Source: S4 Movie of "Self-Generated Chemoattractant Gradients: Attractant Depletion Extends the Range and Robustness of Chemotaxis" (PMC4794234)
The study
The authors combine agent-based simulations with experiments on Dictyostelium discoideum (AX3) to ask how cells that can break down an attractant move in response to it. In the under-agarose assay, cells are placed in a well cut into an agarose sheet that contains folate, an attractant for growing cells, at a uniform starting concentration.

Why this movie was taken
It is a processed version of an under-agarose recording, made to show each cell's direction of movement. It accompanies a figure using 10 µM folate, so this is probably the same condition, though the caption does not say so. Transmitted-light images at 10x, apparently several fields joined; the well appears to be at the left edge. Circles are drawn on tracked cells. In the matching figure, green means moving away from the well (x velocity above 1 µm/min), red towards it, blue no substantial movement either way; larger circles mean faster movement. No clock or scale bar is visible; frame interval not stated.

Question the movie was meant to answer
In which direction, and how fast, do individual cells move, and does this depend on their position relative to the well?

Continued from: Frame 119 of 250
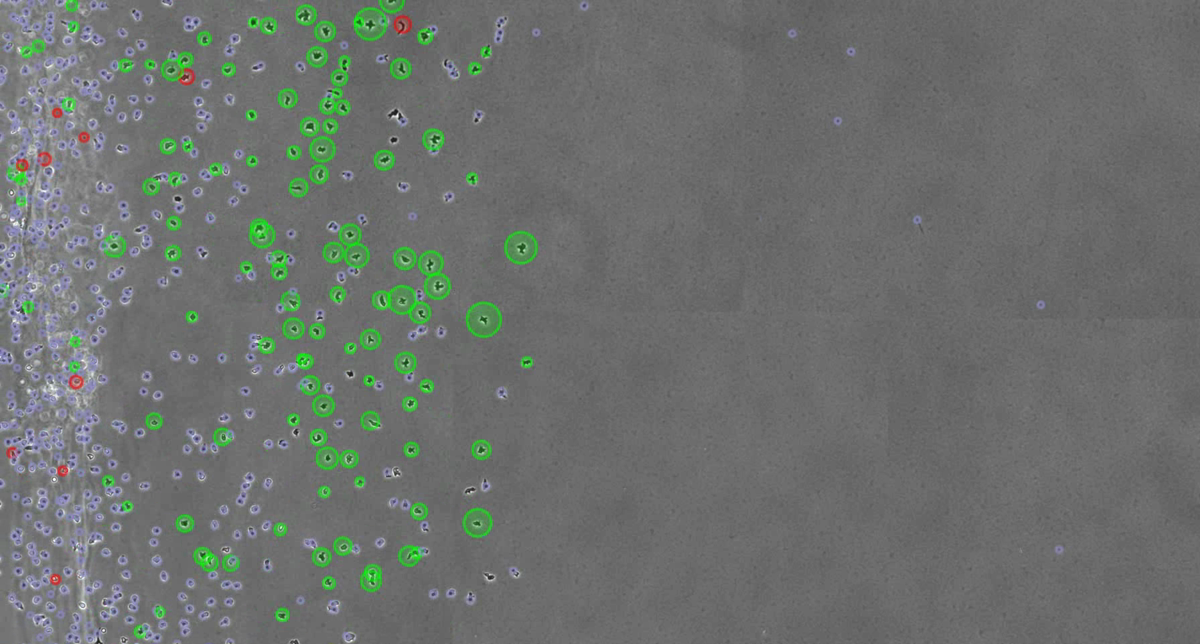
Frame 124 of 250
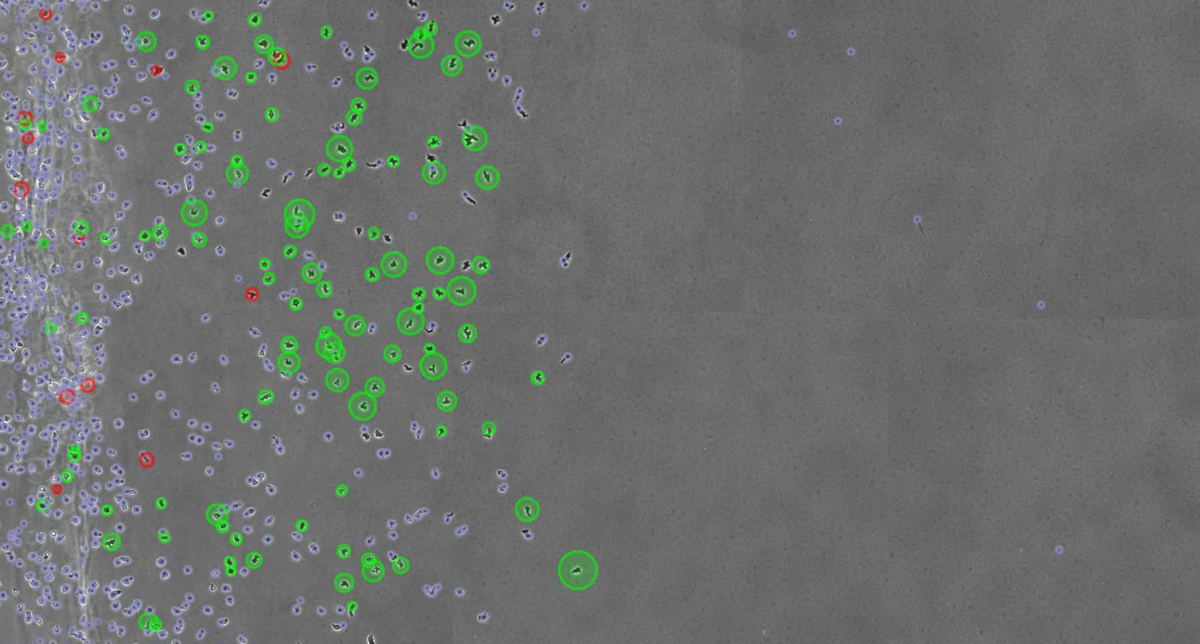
The leading amoebae keep running outward together, so guidance now seems to reach even the farthest cells. Three, widely spaced along the margin, advance at nearly every step while distant specks stay fixed. The fastest, toward one end, becomes the most advanced cell of all; it has no outward marker for most of its run and gains one of the largest only near the end. Since other markers keep pace with the cells that carry them, the tracking probably lost this one and then recovered it.

The overtaker that had stalled appears to hesitate briefly, then crawl outward about as far as many front cells. My suggestion that it had outrun useful guidance now looks too strong: it may only have paused, or the group's folate slope may have caught up with it. The other overtaker advances, slows and loses its marker.

The wrong-way front cell loses its inward marker at once, so that reversal was not sustained. Midway through the band, another amoeba does crawl back over several frames among outward-moving neighbours, so steering remains probabilistic.

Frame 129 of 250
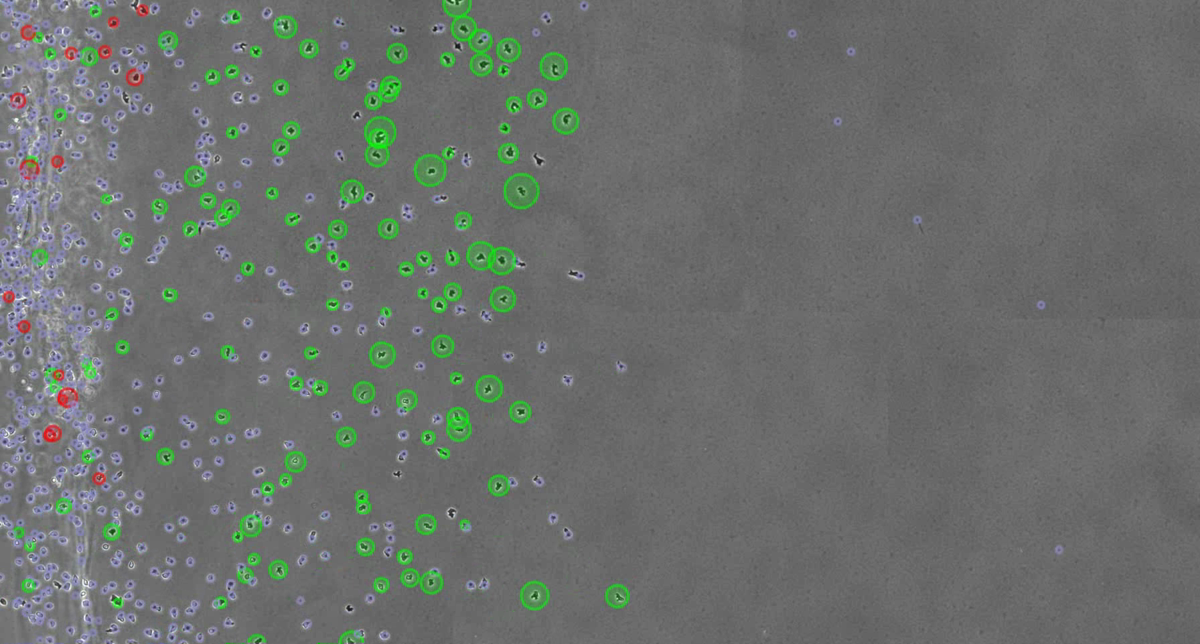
The outward bias now sorts the amoebae cleanly by position: front and band cells keep crawling outward, and by the end all visible inward markers lie in or just outside the crowd, as expected if the self-made slope is steepest toward the front. Several front cells gain at nearly every step while distant specks stay fixed.

The leading forerunner advances at first, slows, then turns along the edge and stops gaining, so my claim that guidance reached even the farthest cells was too strong. It may have outrun the group's folate slope, or simply turned by chance. Against distance alone deciding, a mid-margin forerunner advances steadily until level with it, even after losing its outward marker, while a cell behind the stalled leader narrows the gap.

Wrong turns can still persist. One band cell crawls back over several frames before losing its marker, and another just outside the crowd moves steadily inward, where the residual slope is probably too weak to correct it quickly.

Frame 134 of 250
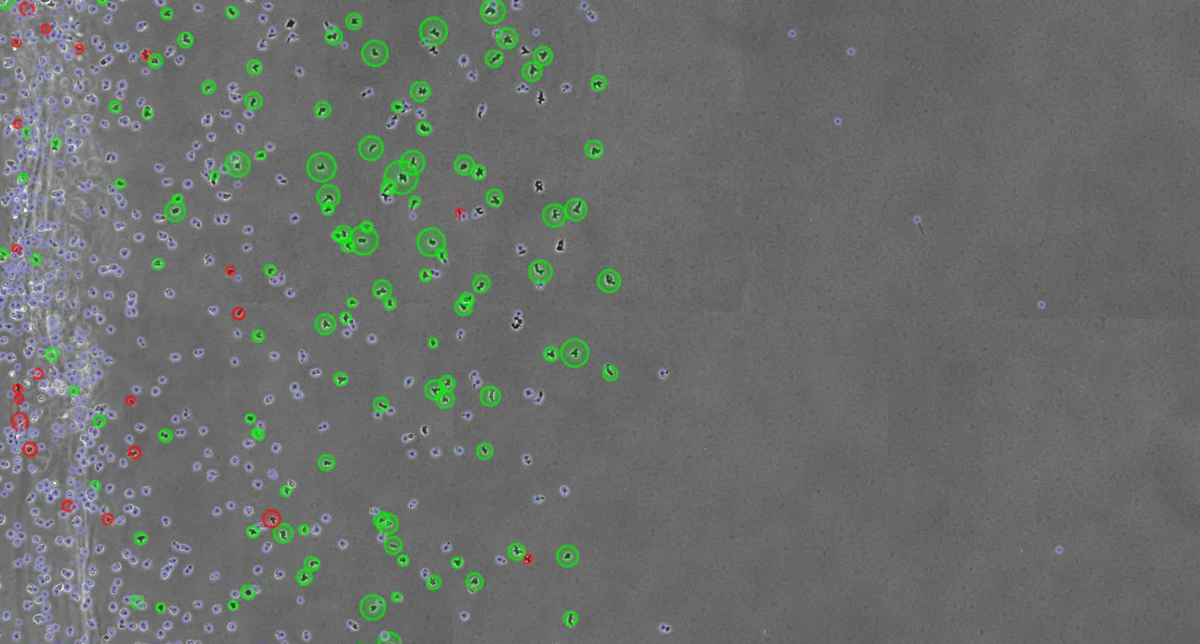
The amoebae keep migrating outward, and the forerunner that had stalled along the edge resumes its advance, so any loss of guidance there was temporary. It gains ground at every step while drifting along the edge, and the mid-margin forerunner stays about level with it. Both end with no outward marker despite advancing past fixed specks. The group's advancing folate slope may now reach them, but random re-orientation would look similar. Another leading cell gains well, then turns along the edge, so steering remains imperfect this far out.

My claim that the bias sorts cells cleanly was too strong. One front cell crawls back toward the well over several frames while a close neighbour advances past it, and a few inward markers also reappear within the band. Cells that close probably share much the same folate slope, so the difference more likely reflects noisy sensing or persistence after a wrong turn, although contact or local folate breakdown could contribute. Outward markers still dominate the front and band.

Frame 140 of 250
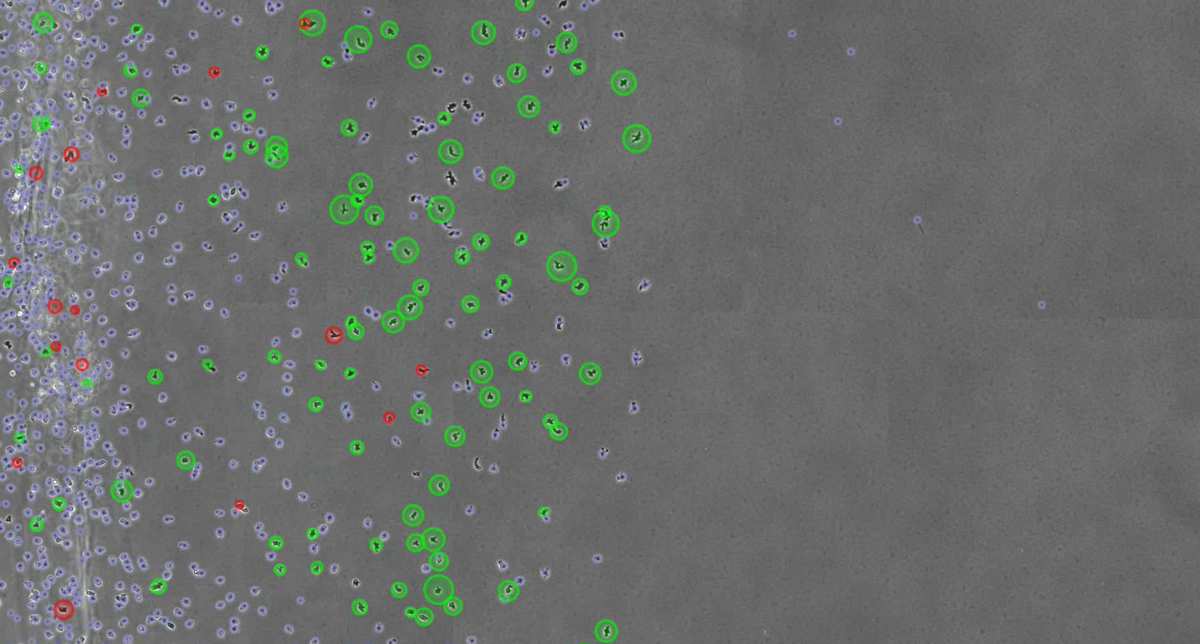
The front amoebae keep migrating outward while the forerunner still in view stops gaining, so the band again catches its outermost cell. This mid-margin forerunner crawls back toward the well, with no inward marker, and ends level with several front cells, as expected if steering is weak ahead of the group's folate slope, though chance turning remains possible. The other forerunner leaves the field almost at once, still edging outward as it travels along the margin, so it tells us nothing more about guidance.

One front cell gains at almost every step and another pauses before running, while most distant specks stay fixed. A third advances well, then turns along the edge.

From the outer crowd, one cell crawls straight back across the well edge during nearly the whole interval, at least as fast as the front cells advance. Cells there can thus still crawl fast but lack a shared direction, as expected in depleted, nearly flat folate. Inward movement within the band stays sparse, although a few cells well behind the front crawl back over several frames, and one near the front backs up, then loses its marker.

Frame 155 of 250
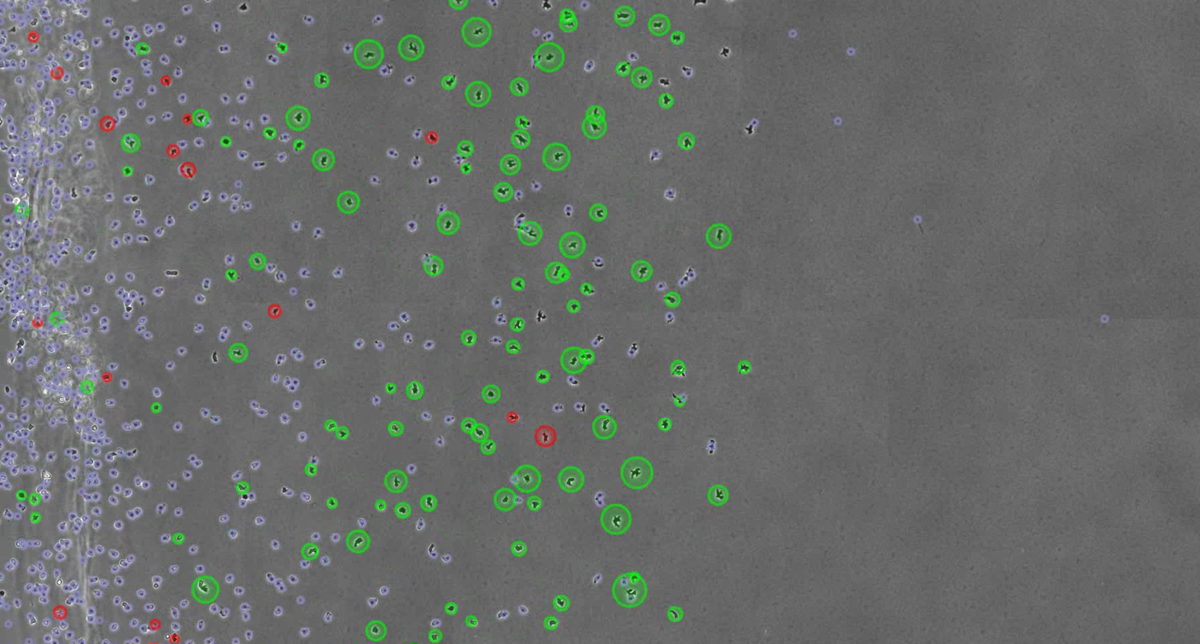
The amoebae keep migrating outward as a travelling band, and its front now includes the farthest clearly motile cells. Two well-separated leaders gain ground throughout, one near mid-margin and one toward the far end, slowing together briefly before moving faster again, while nearby distant specks stay fixed. The mid-margin leader loses its outward marker for part of this run. Such sustained advance suggests the self-made folate slope has caught up with the outermost cells, although strong persistence would look similar.

Outward movers have become somewhat sparser between the crowd and the middle of the band, and by the end several inward-marked cells sit just outside the crowd. This fits a steep slope that travels with the front and leaves flatter, depleted folate behind, where only some cells still find direction.

Steering remains noisy: late on, one cell well inside the band steps inward about as fast as the leaders advance, while its neighbours move outward. An inward marker at the front is brief, with no clear sustained retreat.

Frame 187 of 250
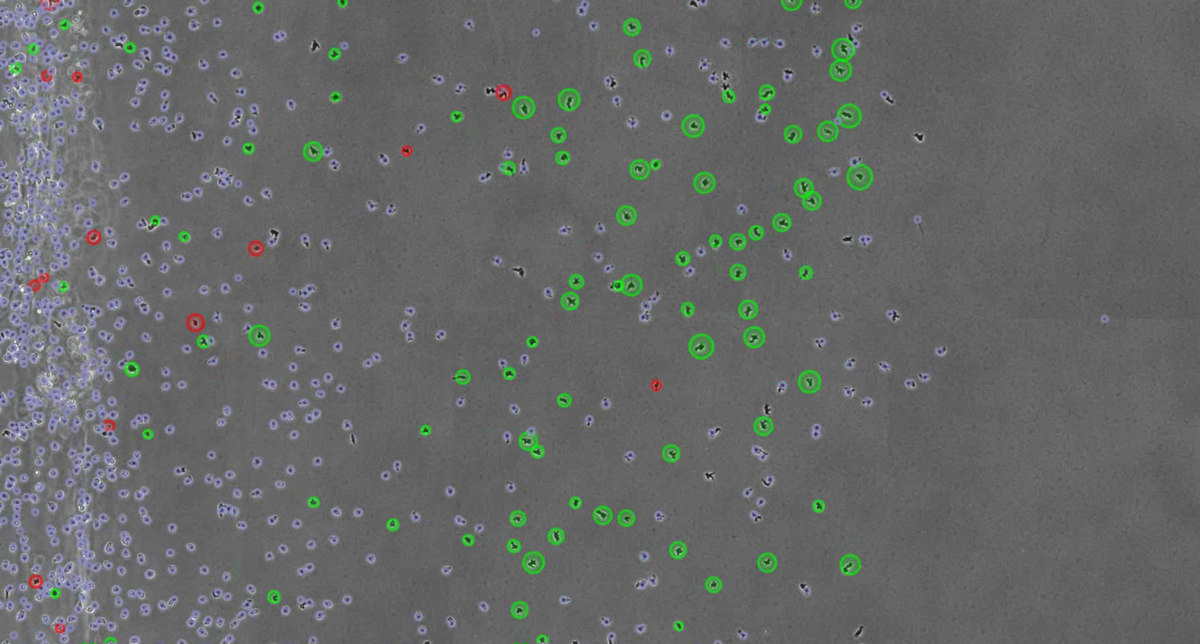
The outward-migrating amoebae have become a distinct wave that is leaving the well behind. The front advances from a little over half to more than two thirds of the imaged distance, and the rear limit of consistent outward movement advances too. Outward markers, which at the last note reached back almost to the crowd, are now concentrated in the outer half of the occupied zone. The many cells nearer the well make almost no net progress, with only scattered movers in either direction, and crawl at about half the speed of wave cells. Continued folate breakdown behind the wave would flatten the slope there, so the residual slope I proposed earlier has probably largely faded; the slowing may also reflect lost stimulation, since folate increases motility in other work (PMC7982419). Sorting is an alternative: responsive cells may simply have left poorer responders behind.

A loose fringe again lies ahead of the marked front, so my view that the front had absorbed the outermost cells held only briefly. These cells lack outward markers, yet they keep gaining ground about as fast as the front, so they are migrating and the tracking is missing them. Inside the wave, a few cells crawl back for around five frames before losing their inward markers, but no shared retreat forms.

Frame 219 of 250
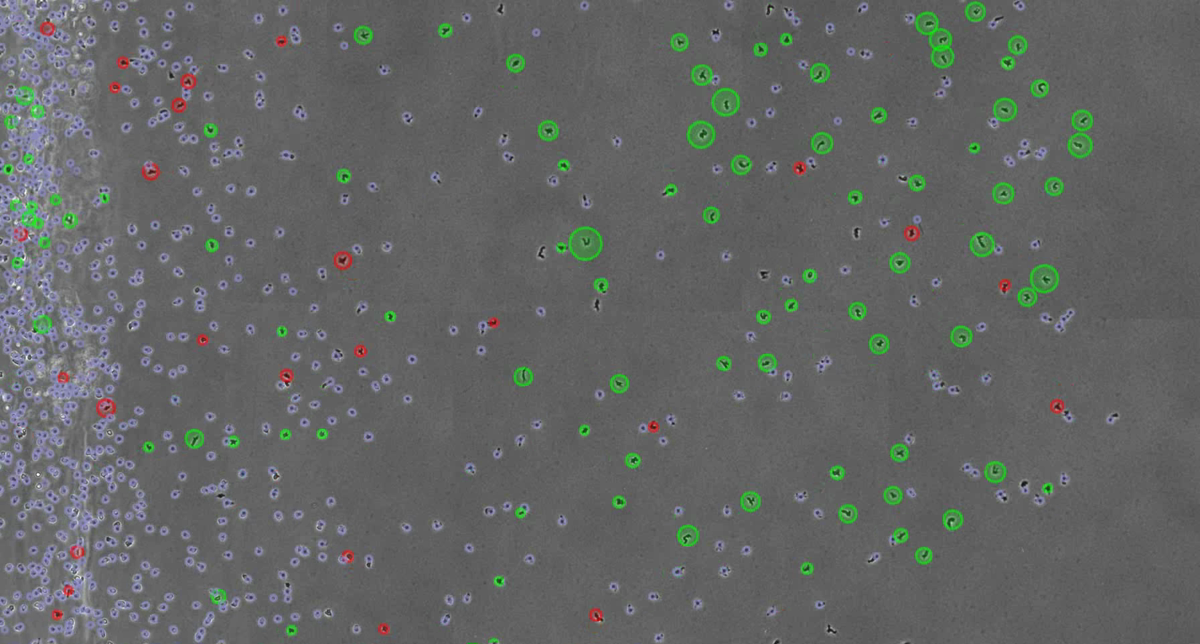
The wave has travelled well away from the well, and its main front has nearly caught the forerunners. The leading outward-marked amoebae advance far into formerly empty ground, where sample drift is now negligible. Some forerunners run out with outward markers early on, then gain little more ground. The farthest of all turns around: it crawls back toward the well for about ten frames, inward-marked throughout and about as fast as wave cells crawl, until the front has almost reached it. That fits a steep folate slope travelling with the group and weak steering ahead of it, with persistence carrying a cell far in the wrong direction, though a chance turn remains possible.

Behind the wave, inward markers become commoner between the crowd and the band and roughly balance outward ones there; some of these cells crawl inward for ten frames or more. The zone has no net direction, as expected in depleted, nearly flat folate, and its cells crawl about half as fast as those in the wave, or less, so lost stimulation, poorer motility or sorting could contribute. Outward markers inside the wave are now spread more thinly, so it is broadening as faster and slower cells separate. Inward markers within its main body remain scattered and mostly short-lived.

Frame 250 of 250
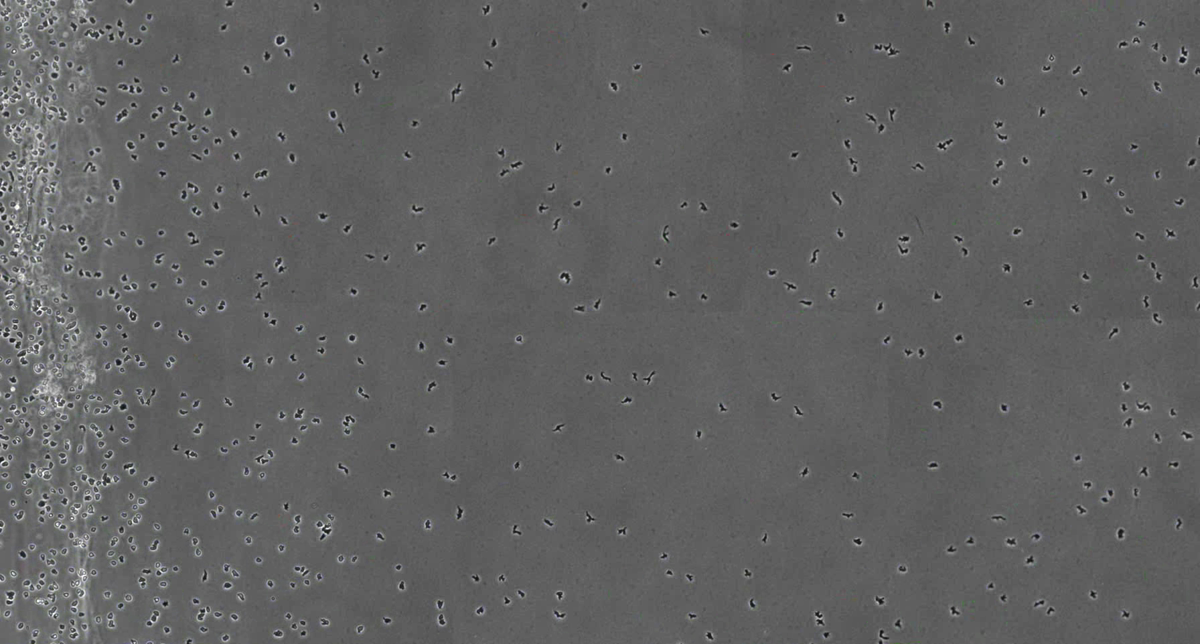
The wave has reached the far end of the imaged area, still steering outward, while the amoebae it left behind have no shared direction. Outward movers become concentrated in the outer third of the field, among hardly any inward ones. The rear limit of consistent outward movement advances at least as far as the visible front, so my suggestion that the wave was broadening did not hold, although cells crossing the field edge hide its true width. A folate slope kept steep by local breakdown, and lost once folate behind is depleted, would hold the group together this way.

Inward movers are scattered through the sparse middle zone, which the wave occupied earlier, and roughly match outward ones there. Cells just behind the wave crawl nearly as fast per frame as those within it, yet make no net progress. They have lost direction rather than motility, which fits a vanished cue better than the sorting out of immotile cells. Closer to the well, cells crawl less than half as fast, and the margin stays densely occupied, probably partly replenished from the well.

Directional markers vanish in the last few frames, probably because velocity is averaged over several later positions; the cells still look elongated and branched. Direction thus depends on position relative to the moving wave more than distance from the well, but without imaged folate or a non-degrading control, the self-made gradient remains inferred.

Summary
Growing *Dictyostelium* sense folate through fAR1 (PMC5969738) and, in other work, destroy it with folate deaminase. A dense population should therefore turn uniform folate into a gradient rising away from the well (PMC7066204). No time calibration is given, so times are frames.

At frame 1 the amoebae were massed at the well margin. By frame 33 they moved in mixed directions, and by frame 65 the outward bias was clear. From frame 84 a broad band migrated outward, its front covering about three tenths of the imaged distance by frame 95, two fifths by 114 and half by 140. Cells ahead of the front often stalled, wandered or turned back until it reached them.

By frame 187 consistent outward movement was confined to the outer part of the population, leaving slower or undirected cells behind. By frame 250 the wave had reached the far end of the imaged area, while many amoebae remained at the well. A folate slope made and carried along by the cells explains this sequence, but folate was not imaged. Other self-made cues could contribute: in other work these cells form outward-moving rings when they deplete oxygen (PMC8378850), and proliferating cells secrete a chemorepellent, AprA (PMC10399982).

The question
The movie answers the direction question clearly and speed in relative terms. Outward movement depends on position: front and band cells mostly move outward (frames 95, 114, 140), while crowd cells show little net or mixed movement. From frames 187 to 250, cells in the zone the wave has vacated move either way about equally, so position relative to the moving wave matters more than distance from the well. Late on, cells just behind the wave crawl nearly as fast as those in it but without net direction, whereas cells nearer the well crawl at half that speed or less. Absolute speeds need a scale and frame interval. Outward and inward markers agree with the cells' actual movement and show no consistent lag, but a no-movement or missing marker often means lost tracking, so outward movers are undercounted. The cause of the bias remains inferred.

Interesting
1. Forerunners often lose direction and are caught by the front (frames 95–119, 140, 219); the farthest crawls back for about ten frames before frame 219. Perhaps they outrun the slope, keeping the wave compact. Moderately sure; several kept advancing, including the unmarked fringe at 187. Test: compare turning and persistence with distance ahead of the front, with and without a non-degradable attractant.

2. The front advances at a roughly steady rate from about frame 75 until it nears the field edge around 235, close to half a percent of the imaged width per frame, whereas unbiased spreading should slow. This suggests that breakdown of a cue and migration set the pace together. Fairly sure of the steadiness; oxygen depletion can also drive a steady ring. Test: calibrate front speed across folate concentrations, in deaminase-deficient cells and without folate.

3. Neighbours behave differently: some run from just outside the crowd (frames 106–110), others crawl back inside the band, and many stay near the well, where cells are slow. This could reflect noisy steering, lost folate stimulation, or lasting differences in receptor level, cell-cycle stage or health. The variation is clear, its cause uncertain. Test: recover stay-behind and wave cells, re-run them separately in fresh folate, and measure fAR1 and deaminase.

